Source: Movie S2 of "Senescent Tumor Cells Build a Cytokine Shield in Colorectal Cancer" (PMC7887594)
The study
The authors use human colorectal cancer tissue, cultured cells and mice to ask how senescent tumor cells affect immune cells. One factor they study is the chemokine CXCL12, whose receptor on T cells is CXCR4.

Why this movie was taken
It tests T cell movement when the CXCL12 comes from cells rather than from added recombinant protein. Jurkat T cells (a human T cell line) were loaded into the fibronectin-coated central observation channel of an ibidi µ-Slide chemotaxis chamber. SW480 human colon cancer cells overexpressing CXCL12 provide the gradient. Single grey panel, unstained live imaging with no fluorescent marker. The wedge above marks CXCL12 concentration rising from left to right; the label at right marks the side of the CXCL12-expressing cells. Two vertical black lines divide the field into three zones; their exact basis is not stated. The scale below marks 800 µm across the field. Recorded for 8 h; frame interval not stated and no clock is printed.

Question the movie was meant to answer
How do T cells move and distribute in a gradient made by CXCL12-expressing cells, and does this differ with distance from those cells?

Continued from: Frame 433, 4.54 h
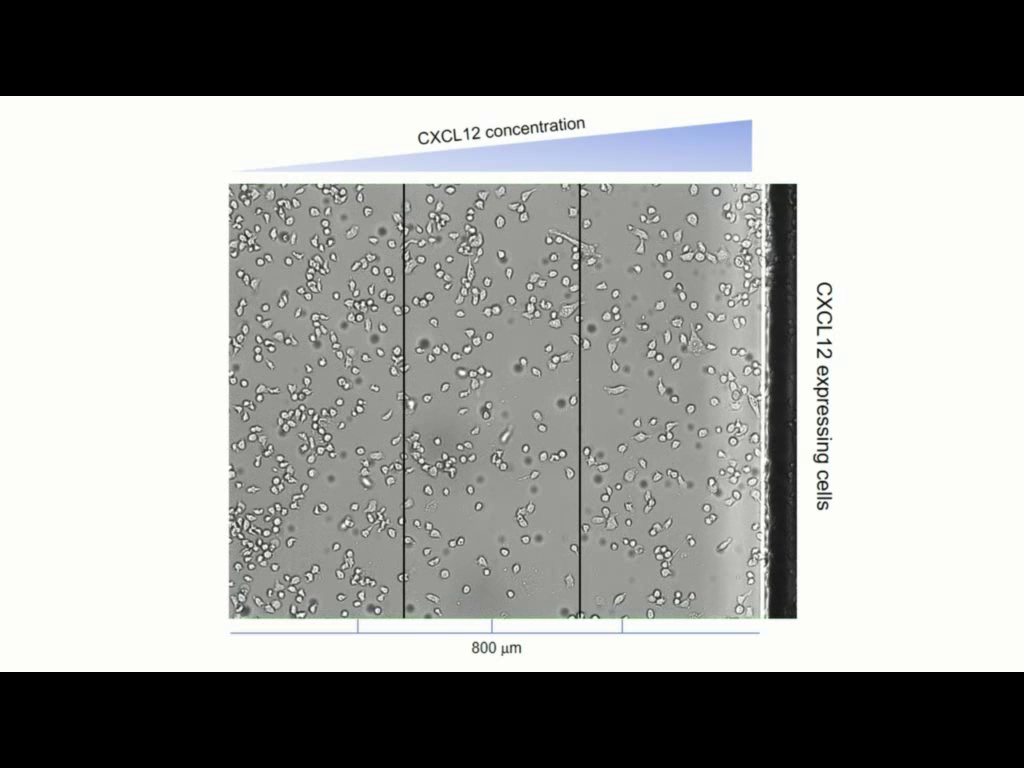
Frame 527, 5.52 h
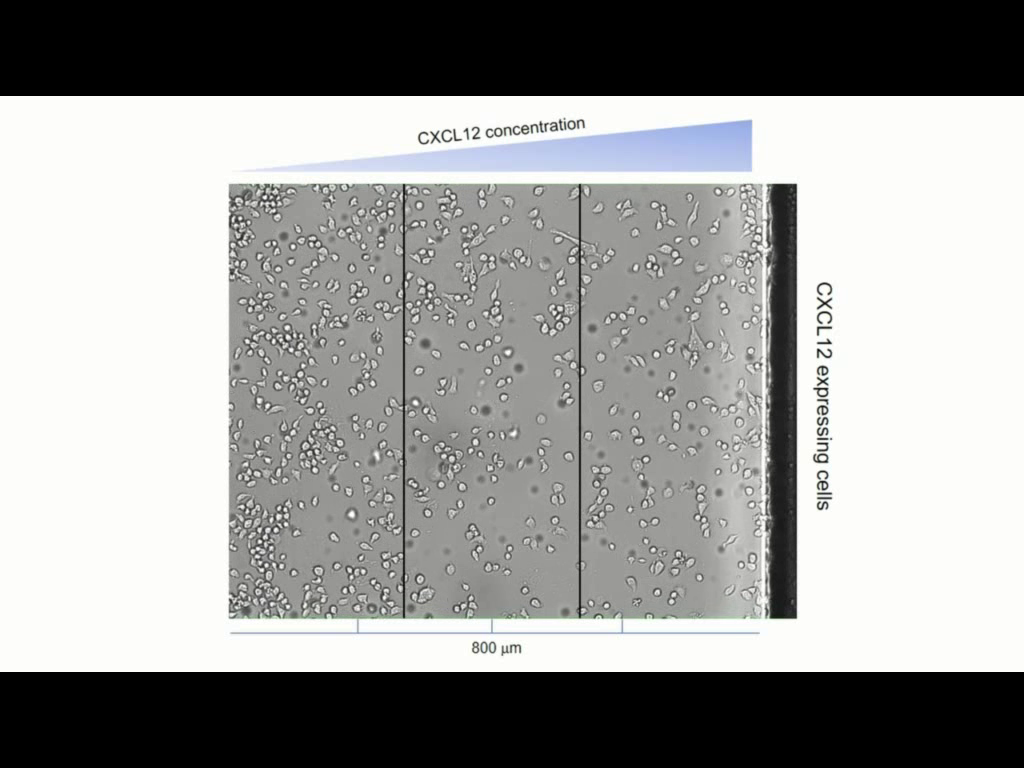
The T cells are now clearly uneven: the far zone gains about 60 cells in this hour, the middle zone about 20 and the near zone hardly any. The lower crowd seen at 4.54 h persists as its members rearrange, and by 5.52 h denser groups also occupy the upper corner and the middle of the far zone. These crowds do not come from cells leaving the source. Far and middle T cells still drift toward it at 0.5–0.7 µm/min, and cells cross the far–middle boundary almost only toward the source. Instead, entry at the low-CXCL12 edge outpaces onward migration, which fades to nearly zero beside the source, where cells also crawl more slowly (about 1.5 against 2.5 µm/min). Rising CXCL12 with CXCR4 desensitisation, or crowding, could slow their passage.

In the lower near zone, T cells gather into a row by about 5.2 h that loosens by 5.52 h, while a separate chain forms nearer the middle zone. As before, such contacts appear reversible. The long-lived middle-zone group shifts and tightens. Several small round T cells now ring one side of a flat granular cell at the middle–near boundary, a closer and longer contact than most. The triangular cell stays anchored.

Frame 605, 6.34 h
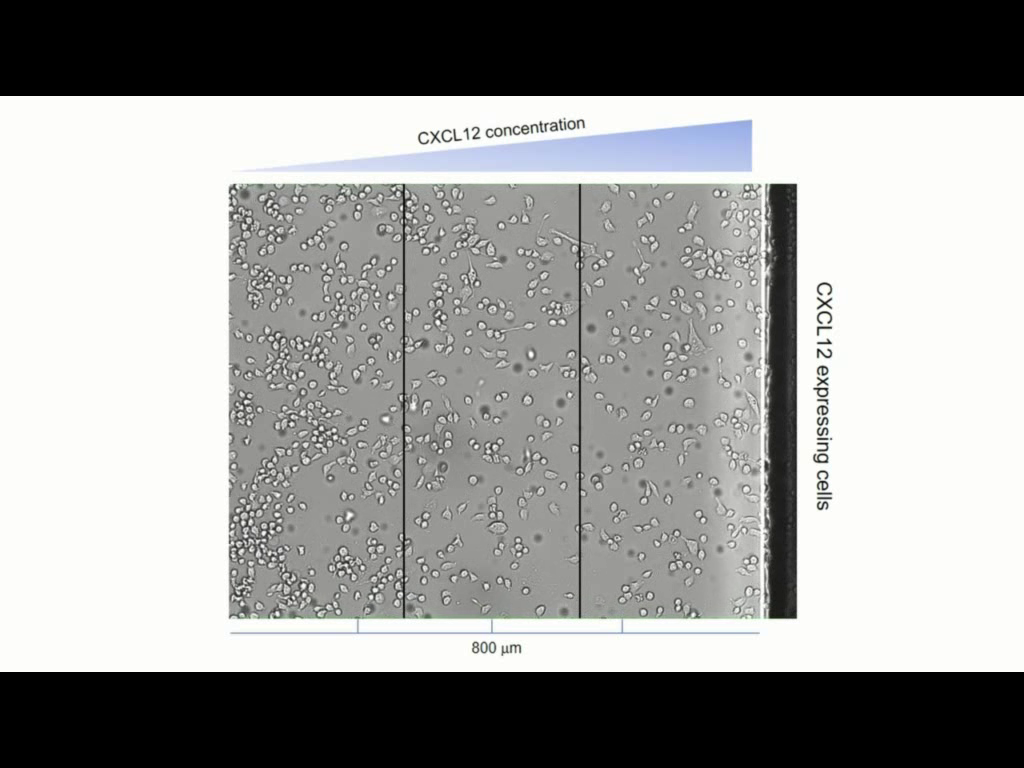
T cells go on arriving at the low-CXCL12 side and working toward the source, so the far zone gains about 35 more cells while the near zone changes little. Net drift is about 0.6 µm/min in the far zone, 0.4 in the middle and 0.2 beside the source, so direction still weakens with closeness. The dense group at the lower outer edge persists while its cells rearrange, whereas the tight upper-corner group loosens.

One unusually large cell in the lower middle zone, roughly 20 µm across, follows the same general direction: from about 5.7 h it advances some 100 µm toward the source and a similar distance along the channel. Beside the source, about a dozen T cells gather loosely in the upper near zone by 6.20–6.34 h, so high CXCL12 does not exclude them. The long-lived middle-zone group opens into a row and then looser clumps. T cells still cluster against the granular cell at the middle–near boundary.

Next to the anchored triangular cell, one cell stays drawn out into a thin strand along the channel edge for about 40 minutes, barely advancing. In the middle zone, another cell moves about 35 µm toward the source while its rear stays stuck, drawing out a tail some 45 µm long. Protrusion and traction work there, but rear release fails.

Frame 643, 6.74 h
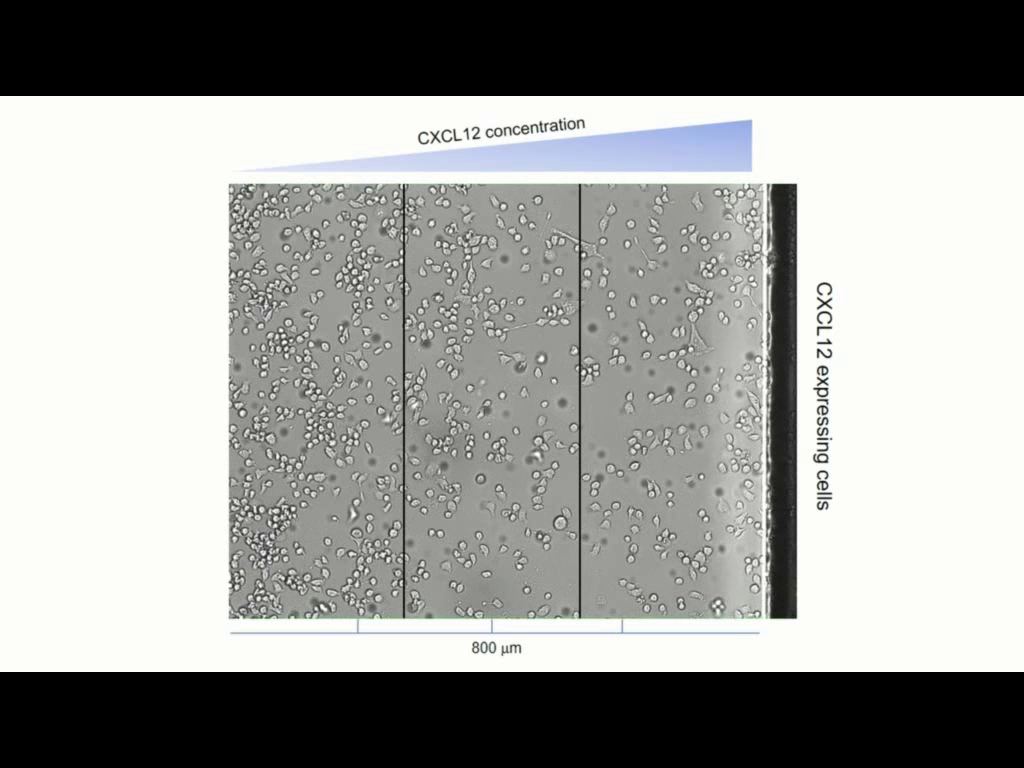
The large round cell in the lower middle zone now travels almost straight up the presumed gradient. It is clearly bigger than its neighbours and covers roughly 95 µm in 24 minutes, about 4 µm/min, without long pauses. The smaller T cells lean the same way but wander more, with a net drift of only about 0.5 µm/min in the far and middle zones. The large cell therefore differs by its persistence rather than its direction. Neighbours do not move in step with it, so active crawling fits better than fluid flow. It could be an unusually large Jurkat cell, perhaps polyploid or near division, and CXCL12 guidance is plausible.

Zone numbers nearly level off in these 24 minutes, with the far zone densest, and drift stays weakest beside the source. The upper near-zone gathering loosens, while another row forms lower in that zone along the gradient axis by about 6.6 h. A small tight group forms at the middle–near boundary, and the far zone gains a rosette-like cluster. The tethered middle-zone cell advances about 20 µm more and reaches the T cells beside the granular cell, stretching its tail further, so rear release remains limiting. The triangular cell barely moves.

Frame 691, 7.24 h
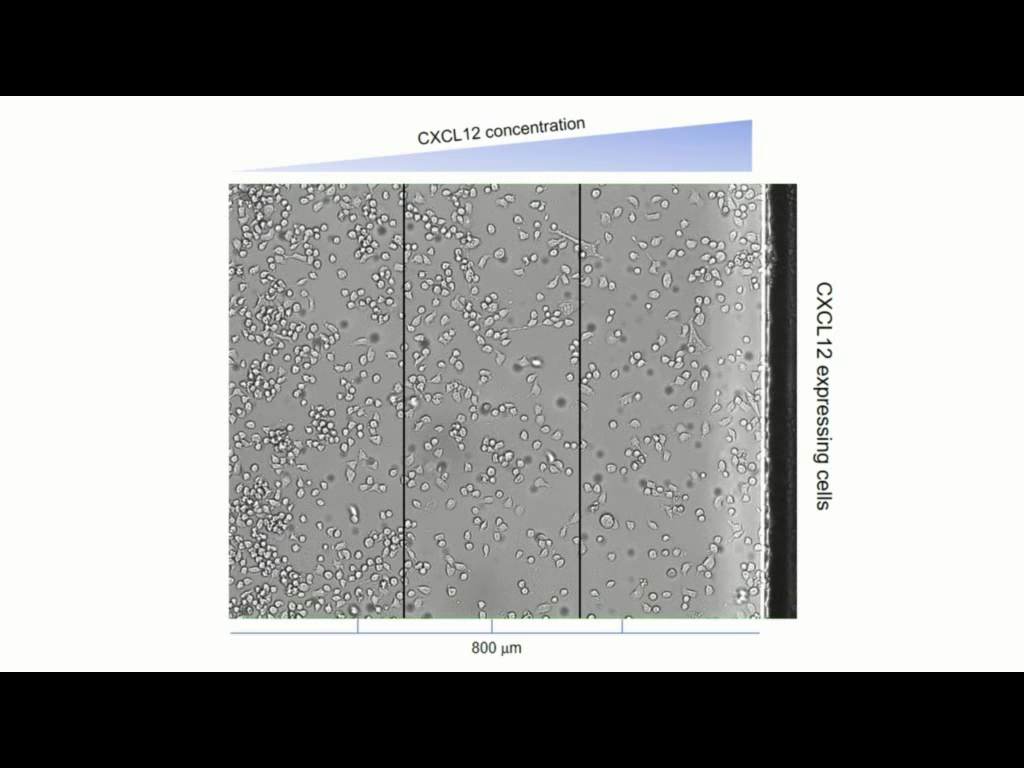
The large round cell continues up the presumed CXCL12 gradient but slows. It crosses from the middle into the near zone around 6.9 h and covers about 70 µm in 30 minutes, averaging 2.4 µm/min against roughly 4 before. Its path stays nearly straight, so its polarity probably persists. The slowing matches its surroundings: smaller T cells crawl at about 2.5 µm/min in the far zone but only about 1.3 beside the source, where their net advance is also least. Rising CXCL12 and CXCR4 desensitisation, or stronger adhesion, could slow both, although one cell's speed also varies by chance.

Far and middle T cells still drift toward the source at about 0.5 µm/min, and the middle zone gains about 20 cells while the near zone gains none. The far zone stays densest, with a compact crowd at its lower outer edge. The far-zone rosette and the lower near-zone row both disperse, again showing reversible contacts. T cells remain packed against the granular cell at the middle–near boundary, whose outline is becoming faint; it may be flattening or deteriorating, and contact alone does not show that T cells harm it. The tethered cell's tail still spans to its old anchor point. A few cells gather beside the anchored triangular cell.

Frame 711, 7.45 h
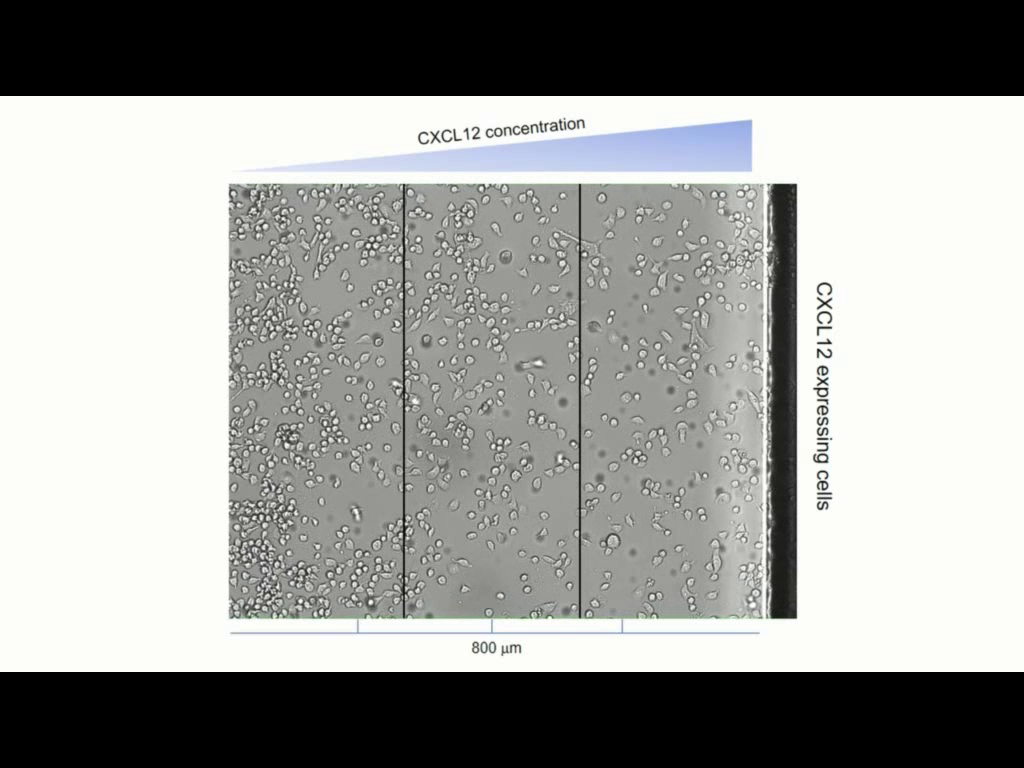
The large round cell stops advancing toward the SW480 cells and turns. It pauses for about five minutes, then crawls roughly 25–30 µm in about eight minutes, mostly along the channel and so across the presumed CXCL12 gradient, with only a slight step toward the source at the end. Its speed, near 3 µm/min while moving, shows that its motor machinery still works, so it has repolarised rather than stalled. Stationary neighbours rule out drift of the field. It turns inside the near zone, where smaller T cells also make little net progress during these 13 minutes. Loss of gradient sensing at higher CXCL12 would fit both, although a single turn can also be random.

Far and middle T cells, in contrast, still advance about 0.5 µm/min toward the source. The far zone stays densest and the source-side strip remains occupied by slow cells changing shape. A tight group of about four cells persists in the near zone, and a short curved chain forms below the anchored triangular cell, both probably adhesive contacts like those before. T cells now lie in file along the tethered cell's strand in the middle zone, perhaps using it as a guide.

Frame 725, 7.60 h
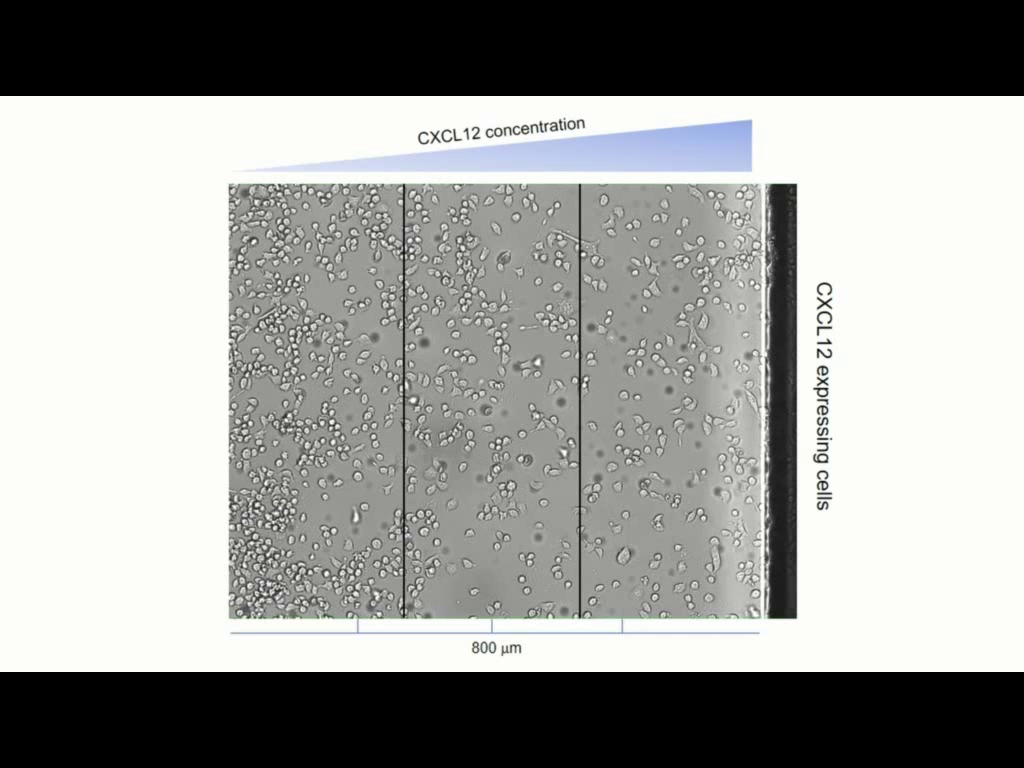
The large round cell resumes some progress toward the SW480 cells, but obliquely. It travels about 30 µm in nine minutes, near 3 µm/min, with slightly more of that displacement along the channel than up the presumed CXCL12 gradient. It also changes from round to a tilted oval and moves very little after about 7.55 h. Its motility machinery remains active, but its path has become more wandering since it entered the near zone.

In the near zone, another cell keeps a broad crescent at one end while its body narrows into a thin tail. This resembles a polarised T cell with an actin-rich front and a rear that is slow to release. Its axis lies across the gradient and its front hardly advances.

Over these nine minutes far and middle T cells still lean toward the source, at about 0.3–0.4 µm/min, while the source-side strip shows no measurable net direction. The far-zone drift is weaker than earlier, perhaps because dense crowds block paths. The near-zone tight group and the chain below the anchored triangular cell persist, though their cells rearrange, so these contacts last at least this long.

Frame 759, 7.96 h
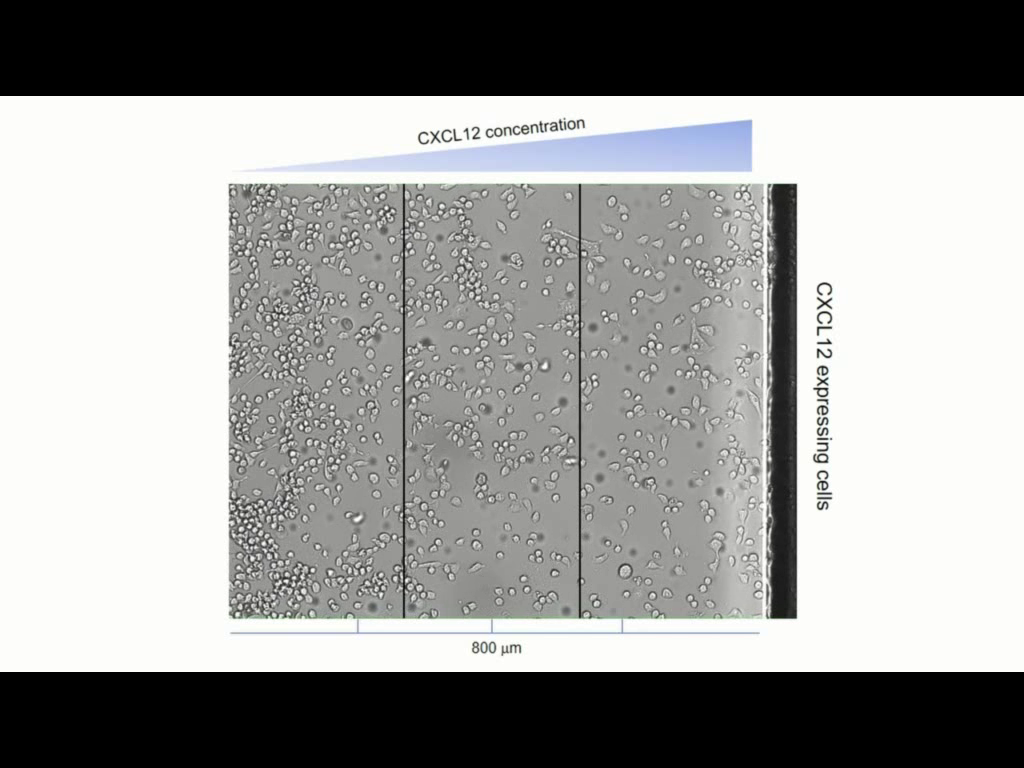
The T cells remain motile late in the recording, still leaning toward the SW480 cells in the far and middle zones (about 0.3–0.45 µm/min) but with no net direction beside the source. Source-side cells also crawl at less than half the far-zone speed, about 1.2 against 2.7 µm/min. At the outer edge of the far zone, T cells pack into a tighter, mostly rounded crowd in its lower part, while nearer the source they stay sparser and are more often tapered or spread. Stronger adhesion at high CXCL12 could produce slow, spread cells there, but crowding could equally keep far cells compact. Zone numbers hold nearly level, so far cells probably advance too little to fill the near zone. Weak repulsion is not needed to explain the sparse near zone.

The large round cell crawls another 20–25 µm along the channel by about 7.8 h, then slows and edges back by about 10 µm. It loses its tilted oval shape for a smooth, round outline. Mitotic rounding is possible, but no division is visible.

The tethered middle-zone cell's tail is now drawn in from behind, so its rear has finally let go. The granular cell beside it is pale and ill-defined, still bordered by a cluster of T cells.

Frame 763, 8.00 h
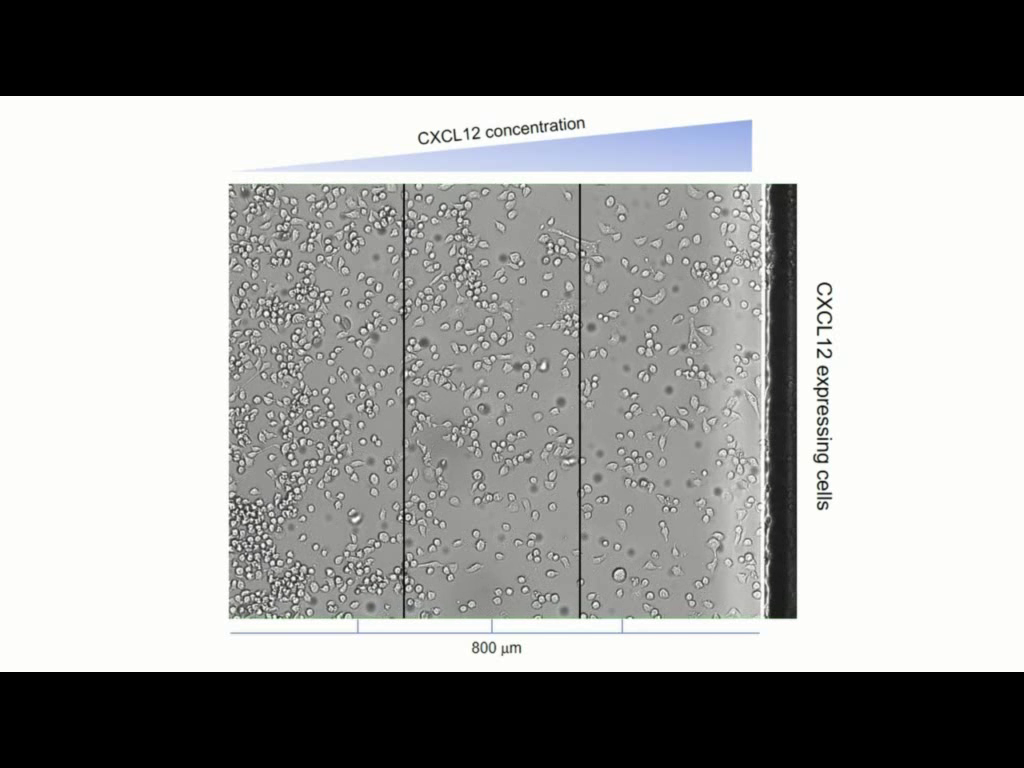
The T cells are still motile in these last two and a half minutes, too short a time to reveal a change in their drift. The far-zone crowd stays packed, changing cells still occupy the source-side strip, and a small near-zone cluster rearranges while the triangular cell stays anchored.

The large round cell moves about 8 µm, along the channel and partly away from the SW480 cells, near 3 µm/min. It has clearly kept its motility despite its round outline, so mitotic rounding seems less likely. Its wandering inside the near zone, after a long straight run through the middle zone, fits weaker guidance close to the source, though one short step cannot show repulsion.

The movie ends with T cells densest far from the source and sparsest near it: the far zone holds about three times its starting number, the middle zone about twice, and the near zone about one and a half times. Entry at the low-CXCL12 edge, directed advance that fades with distance travelled, and slowing near the source together account for this pattern. A no-CXCL12 control would show how much of it depends on CXCL12.

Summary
Jurkat T cells crawl on fibronectin by repeated protrusion and rear retraction, beside SW480 cells secreting CXCL12. Their paths wander, but together they form a biased walk toward the source. The lean is slight by 0.23 h, present in every zone by 0.88 h and strongest at about 2–4 h, when far-zone cells gain about 1 µm/min out of a speed near 2.6. Beside the source it fades from about 0.6 µm/min before 2 h to almost nothing after about 3.3 h, and cells there slow from about 2.3 to 1.2 µm/min by 8 h.

T cells keep entering across the low-CXCL12 edge and almost none leave, so numbers rise about threefold in the far zone, twofold in the middle and one and a half times in the near zone. Division is too slow to explain this. Groups and rows form and dissolve, and broad anchored cells, possibly SW480, stay in place.

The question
The movie answers it largely. T cells move up the gradient made by CXCL12-expressing cells, and their response depends on distance: far and middle cells stay directed to 8.00 h, while those beside the source lose direction by 3.61 h and slow down. They are not expelled, yet they do not pile up at the source. The result is a distribution dense far from the source and sparse near it (0.00 versus 8.00 h).

The frames do not show the cause. CXCR4 saturation or desensitisation at high CXCL12 would fit: in other work Jurkat cells followed CXCL12 at low average levels but moved nearly at random at high ones, though without the slowing seen here (PMC7231302). In this study's companion movie with recombinant CXCL12, cells drift toward 50 ng/ml but show little or no drift at 0 or 1,000 ng/ml. A locally flat gradient, other SW480 products and crowding remain possible; CXCL12-negative SW480 cells and a measured gradient are needed.

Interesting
1. T cells lose direction and speed close to the source while far cells keep both. I am confident of the difference, unsure of the cause. Image surface CXCR4 by distance, and test a CXCR4 mutant that cannot internalise.

2. Near-source T cells late in the movie are more often tapered or spread, while far ones pack into round crowds. CXCL12 might strengthen integrin adhesion, which would also slow cells, or crowding might suppress spreading. I am moderately confident of the contrast. Vary seeding density in uniform CXCL12 and block VLA-4.

3. One unusually large round cell runs up the gradient from about 5.7 h, reaching about 4 µm/min (6.34–6.74 h), then slows and wanders once inside the near zone (7.24–8.00 h). It may be a polyploid Jurkat cell losing guidance as the small cells do. Its path is clear; its identity is not. Label DNA, CD3 and an epithelial marker, and track many large cells.

